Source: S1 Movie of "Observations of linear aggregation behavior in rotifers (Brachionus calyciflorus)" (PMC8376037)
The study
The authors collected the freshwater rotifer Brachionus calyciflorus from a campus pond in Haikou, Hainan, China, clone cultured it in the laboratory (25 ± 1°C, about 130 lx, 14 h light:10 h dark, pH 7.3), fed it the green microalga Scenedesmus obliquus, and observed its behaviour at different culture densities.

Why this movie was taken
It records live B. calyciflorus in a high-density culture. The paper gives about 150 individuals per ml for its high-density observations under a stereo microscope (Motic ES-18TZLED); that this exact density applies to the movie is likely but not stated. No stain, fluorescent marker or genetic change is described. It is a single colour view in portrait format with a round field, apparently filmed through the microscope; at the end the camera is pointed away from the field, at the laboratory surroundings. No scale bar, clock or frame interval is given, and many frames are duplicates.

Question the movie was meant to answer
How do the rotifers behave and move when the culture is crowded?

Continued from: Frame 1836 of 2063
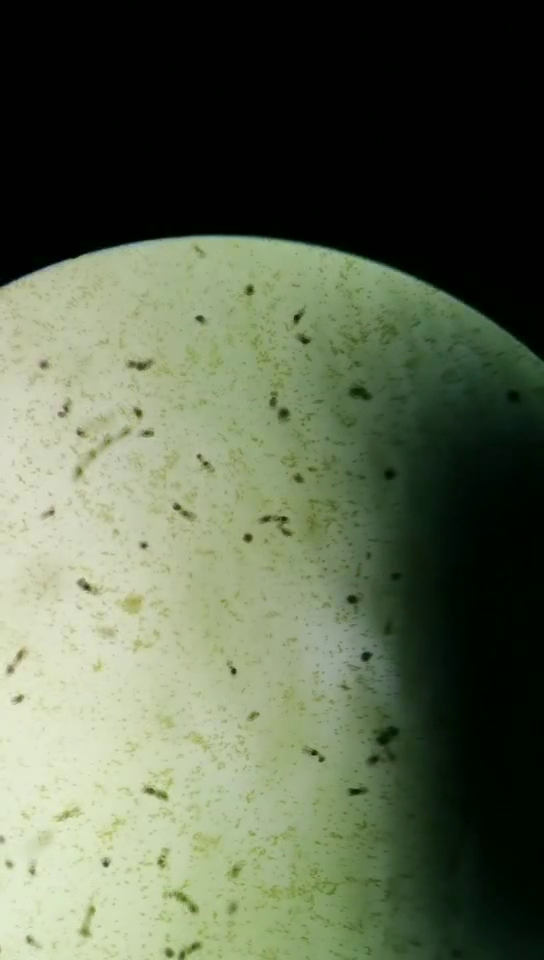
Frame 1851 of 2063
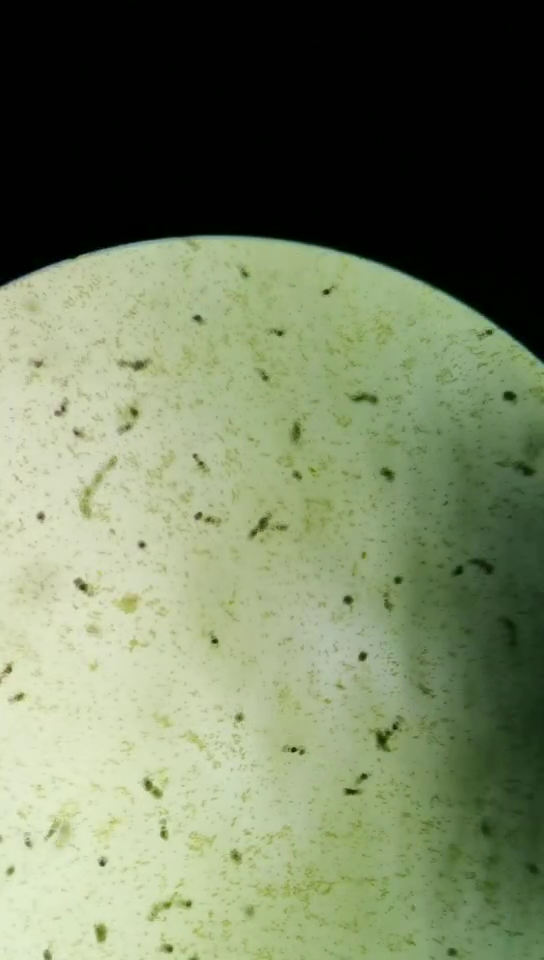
The travelling chain keeps swimming as one unit and now steers. It slides mostly along its own length past the stationary algae, and its leading end turns first while the rest follows without a gap. That fits a front corona setting the course while animals behind hold on by the foot, though the joints remain unresolved.

Near the centre, a short row appears to gain a member. A round body beside it draws out and meets the row's end, making a continuous arc that then tightens into a compact group with a crossing body. This may be a foot attachment, but turning or overlapping animals could look the same. Farther up, two close bodies part, while the fixed pair right of centre stays put and the knot below it persists with altered branching.

As the obstruction recedes, rotifers reappear on the right, confirming they were hidden rather than dispersed. A body there extends into an arc beside its neighbour, so shading has not stopped movement altogether.

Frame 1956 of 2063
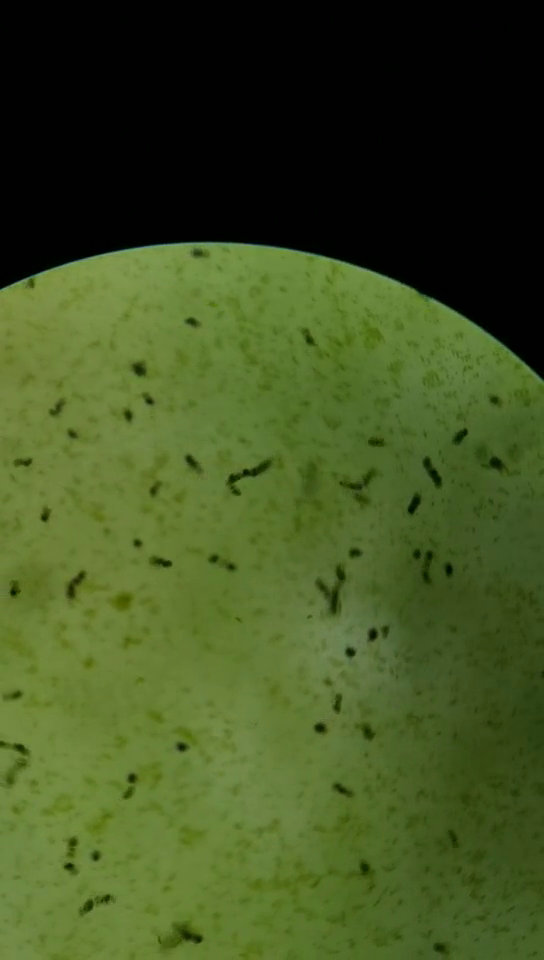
Travelling chains of rotifers now meet anchored animals, with different outcomes. A long, straight row of many beaded bodies enters from the left margin and advances past the algae for more than twice its length. It slides by the upper-middle core, which for a while looks like a side branch but keeps its place as the row moves on. The front then reaches another animal that has been holding still above the centre, and the row has begun to shorten there.

A shorter chain closes from the left on the upper of the two fixed animals right of centre, where the two now overlap in a Y shape. A foot may have gripped, but the chain is blurred and could lie at another depth. The lower fixed animal stays put while a short row lingers and swivels beside it, then stands apart, so lying close to a fixed animal need not end in attachment. The knot below the pair breaks up early.

The blurred chain from the rim carries on inward, bends into a U and crosses a small group near the centre, where it can no longer be identified as the focus changes. Swimming clearly continues in the dimmer view, but lamp and exposure changes cannot be separated, so light responses remain untested.

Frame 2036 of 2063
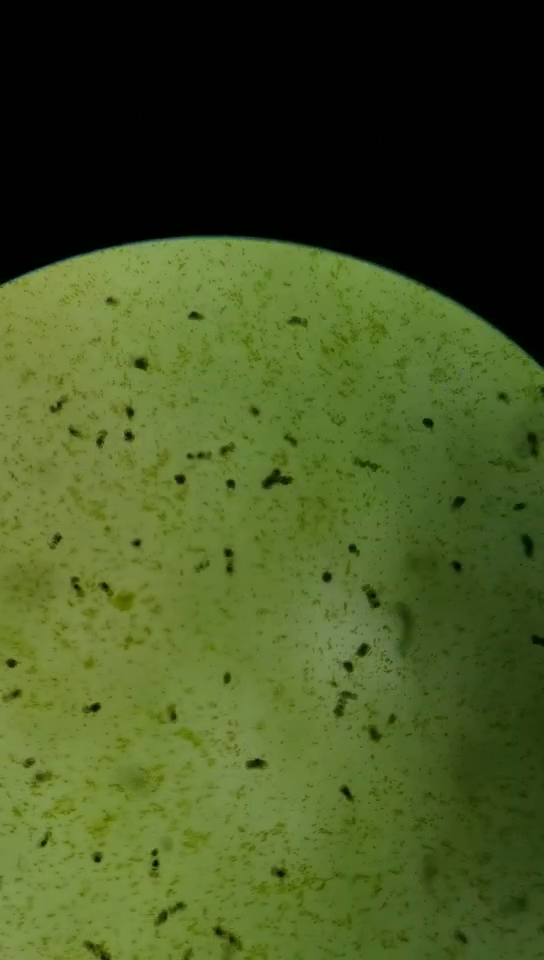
A travelling chain of rotifers stalls where it meets a still animal. The row from the left margin, its front now at the animal holding above the centre, shortens as it turns toward the lens and seems to drop one body from its tail. The rest folds into a dark, compact group that keeps its place while it swivels and branches. A grip on the held neighbour would stop a chain like this, though no joint is visible.

The shorter chain does not stay. It draws clear of the upper fixed animal, arches until its other end touches that animal, lets go or slides off, and swims down to the lower fixed animal. It curls there, then moves away toward the right and out of focus, becoming the blurred arc now seen. Both fixed animals keep their places, and a single swimmer has come to rest beside the lower one, making a new close pair. Contact between a chain and an anchored rotifer is thus reversible in one case and lasting so far in the other.

Farther right, two elongated bodies meet in a V and part. Most animals in sharp focus are now single or in short groups, but focus favours the algal layer, so chains elsewhere may be missed. Without a sparse culture for comparison, crowding cannot be shown to cause the linking.

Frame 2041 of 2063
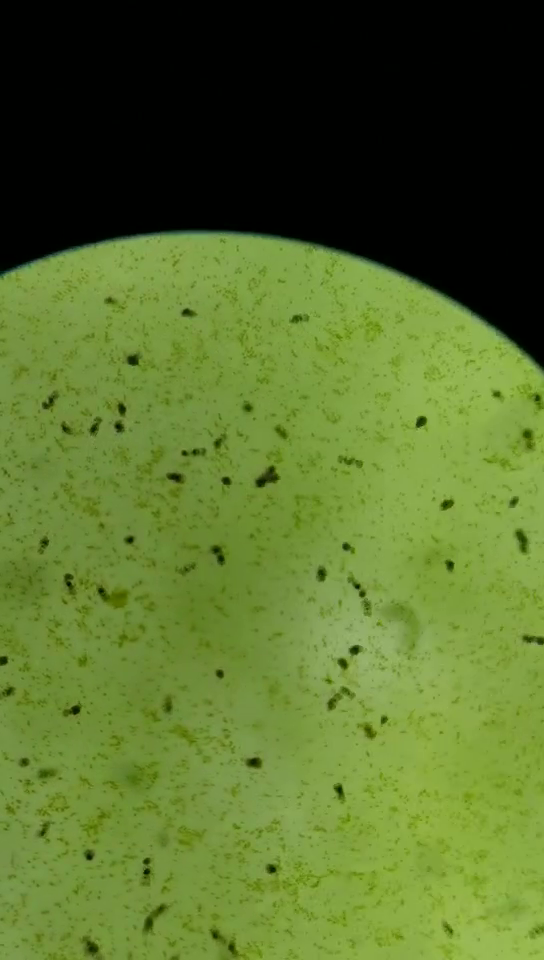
The linked-looking rotifers mainly flex and pivot over this short interval, with little clear exchange of members. The blurred arc right of centre, the chain that swam off from the fixed animals, curls from a gentle bow into a hook while staying near the same algae. Its members stay continuous as it bends, as in a flexible chain at another depth.

Beside it, a compact row draws out into a beaded line with smaller units between its ends. Joined animals straightening, or a row turning into side view, would do this, and some beads may be eggs. The fixed pair below stays close while its upper member turns, and the angled group beneath opens wider without dispersing, as bodies swivelling around foot attachments might.

The right side brightens abruptly, yet the same animals remain there with no immediate scatter or gathering. This is too brief to exclude a slower light response.

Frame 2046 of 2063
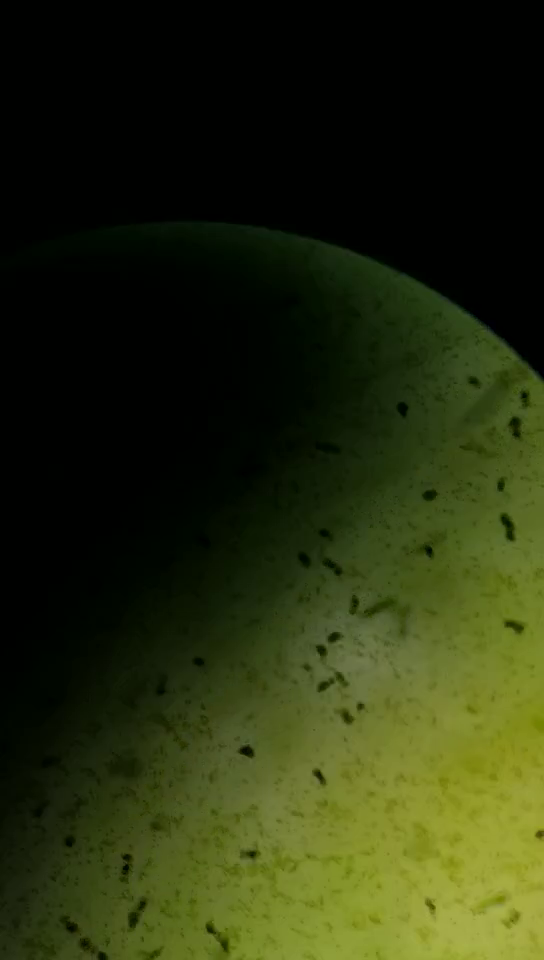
The beaded row of rotifers above the fixed pair appears to come apart: an elongated body now lies at its upper end, with a clear gap before another body lower down. A foot releasing its hold would do this, but with the row's members turning and another animal arriving, a break between known neighbours cannot be proved. A slanting, elongated body now lies between the lower piece and the blurred arc, perhaps a newcomer or part of the old row.

The fixed pair right of centre keeps its spacing once the shared shift of the view is allowed for, as anchored animals would, while the angled group beneath it rearranges but stays close. Near the rim, a long blurred body or row lies across the field, possibly another chain in open water.

The deep shadow spreading from the upper left hides animals there, so their disappearance is not dispersal. Those still visible show no common flight or gathering, although this is too brief to test a light response.

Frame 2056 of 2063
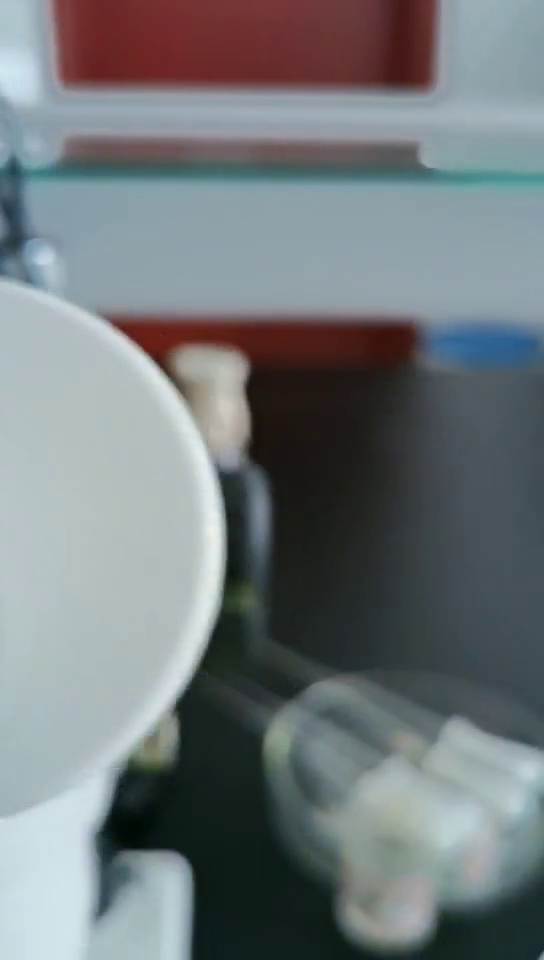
The rotifers are out of sight because the camera has swung away to the laboratory bench, so their behaviour over this interval is unknown, and the last linkages cannot be followed to attachment or release. My treatment of the late shadow, and perhaps the abrupt brightening before it, as possible changes in the animals' light needs correcting: the field slid out of view as darkness closed over it, so the camera was probably leaving the eyepiece while the culture's illumination stayed the same.

What the movie leaves is a crowded population in which many animals swim alone, others hold to fixed sites, and some form flexible chains that travel as units and later break up. Foot adhesive holding neighbours while coronas drive the swimming remains the likeliest mechanism, but the joints were never resolved. Whether crowding causes the linking, and whether it saves energy, aids feeding or serves another purpose, needs sparse-culture comparisons and closer views.

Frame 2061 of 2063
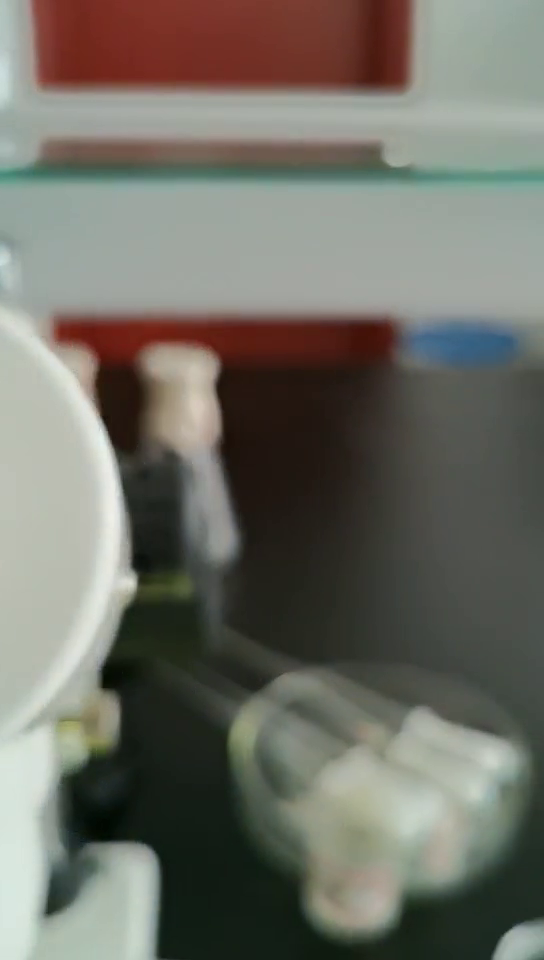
The rotifers remain out of view while the camera drifts across the bench, so this interval adds nothing about whether the last chains held, flexed or broke apart. All the movement here belongs to the camera, and the culture presumably carried on swimming, feeding and linking unseen.

The evidence for the crowded population therefore ends with the last views through the eyepiece: solitary swimmers, animals held at fixed sites, and flexible chains, a few of which moved past the stationary algae as units before breaking up or being lost to view. Gripping by the foot, with coronas supplying the thrust, is still an inference. Following one chain at higher magnification, with foot and corona resolved, would test it, and the same clone filmed when sparse would show whether linking rises simply because neighbours meet more often or because the animals change their behaviour when crowded.

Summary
Each *Brachionus calyciflorus* swims and feeds with its ciliated corona and can attach by its adhesive foot. In this crowded culture, clone-mates spread through algae-rich water behaved in three ways. Many swam alone throughout. At least ten sites were held by fixed animals from the first frame to 2041, where visitors assembled, pivoted and left. The upper-middle core, probably one egg-bearing female, gained a string by 401, lost it by about 500, was rebuilt and stripped again by 936 and still held its place at 2041. Others formed flexible chains that swam as units. One of four or five bodies, followed from about 1085, covered more than four times its length by 1166, steering from its front, and left by 1257. Another, of five or six, can be followed from about 1213 to 1546 through several end-on turns. A third swam in from the rim between 1766 and 1851. Chains met fixed animals with different results: one passed (1217), one ran through a group (1609 to 1657), one stalled and folded (1956 to 2036). Crowding on the right at 1526 had dissolved by 1766. Foot attachment with corona-driven towing probably explains the chains, but no joint was resolved. The culture is out of view by 2056.

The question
Partly answered. In the crowded culture, rotifers swim singly, hold to fixed sites for the whole recording, and repeatedly form pairs, branched groups and chains of several bodies that bend, travel and rearrange. Joint travel shows best from 1085 to 1257, where one row keeps its spacing through repeated turns past stationary algae, and again from 1766 to 1851. Frames 401 to 936 show turnover around one anchored animal; 1956 to 2036 show one chain stalling at a still animal while another leaves two fixed ones. The movie does not show how animals grip, who pulls, or what linking achieves. Without a sparse culture, it cannot show that crowding causes it.

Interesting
1. Fixed animals may seed groups and catch chains. Newcomers repeatedly gathered at the upper-middle core and right of centre, yet some chains touched a fixed animal in view and swam on. I am sure the sites persist, less sure that contact means attachment. Tracking arrivals in three dimensions, and comparing anchored animals with inert beads of similar size, would test whether they attract partners or are merely easy to hit.

2. The front animal may steer a chain. In at least two chains (1085 to 1241, 1836 to 1851) the leading end turned first and the rest followed. I am confident of that sequence, but not that the front corona sets the course. High-speed, magnified filming of coronas and feet, with chain and solitary speeds measured, would show who supplies thrust and whether linking saves effort.

3. Small beads between larger bodies may be carried eggs. The core's row swung about its outer bead (416 to 676) like one egg-bearing female on her foot, so such females may anchor strings. Confidence is moderate for the core and low for beads in chains, because turning changes body outline. Isolating chains and counting females, males and eggs would test this, and whether linking relates to mating.

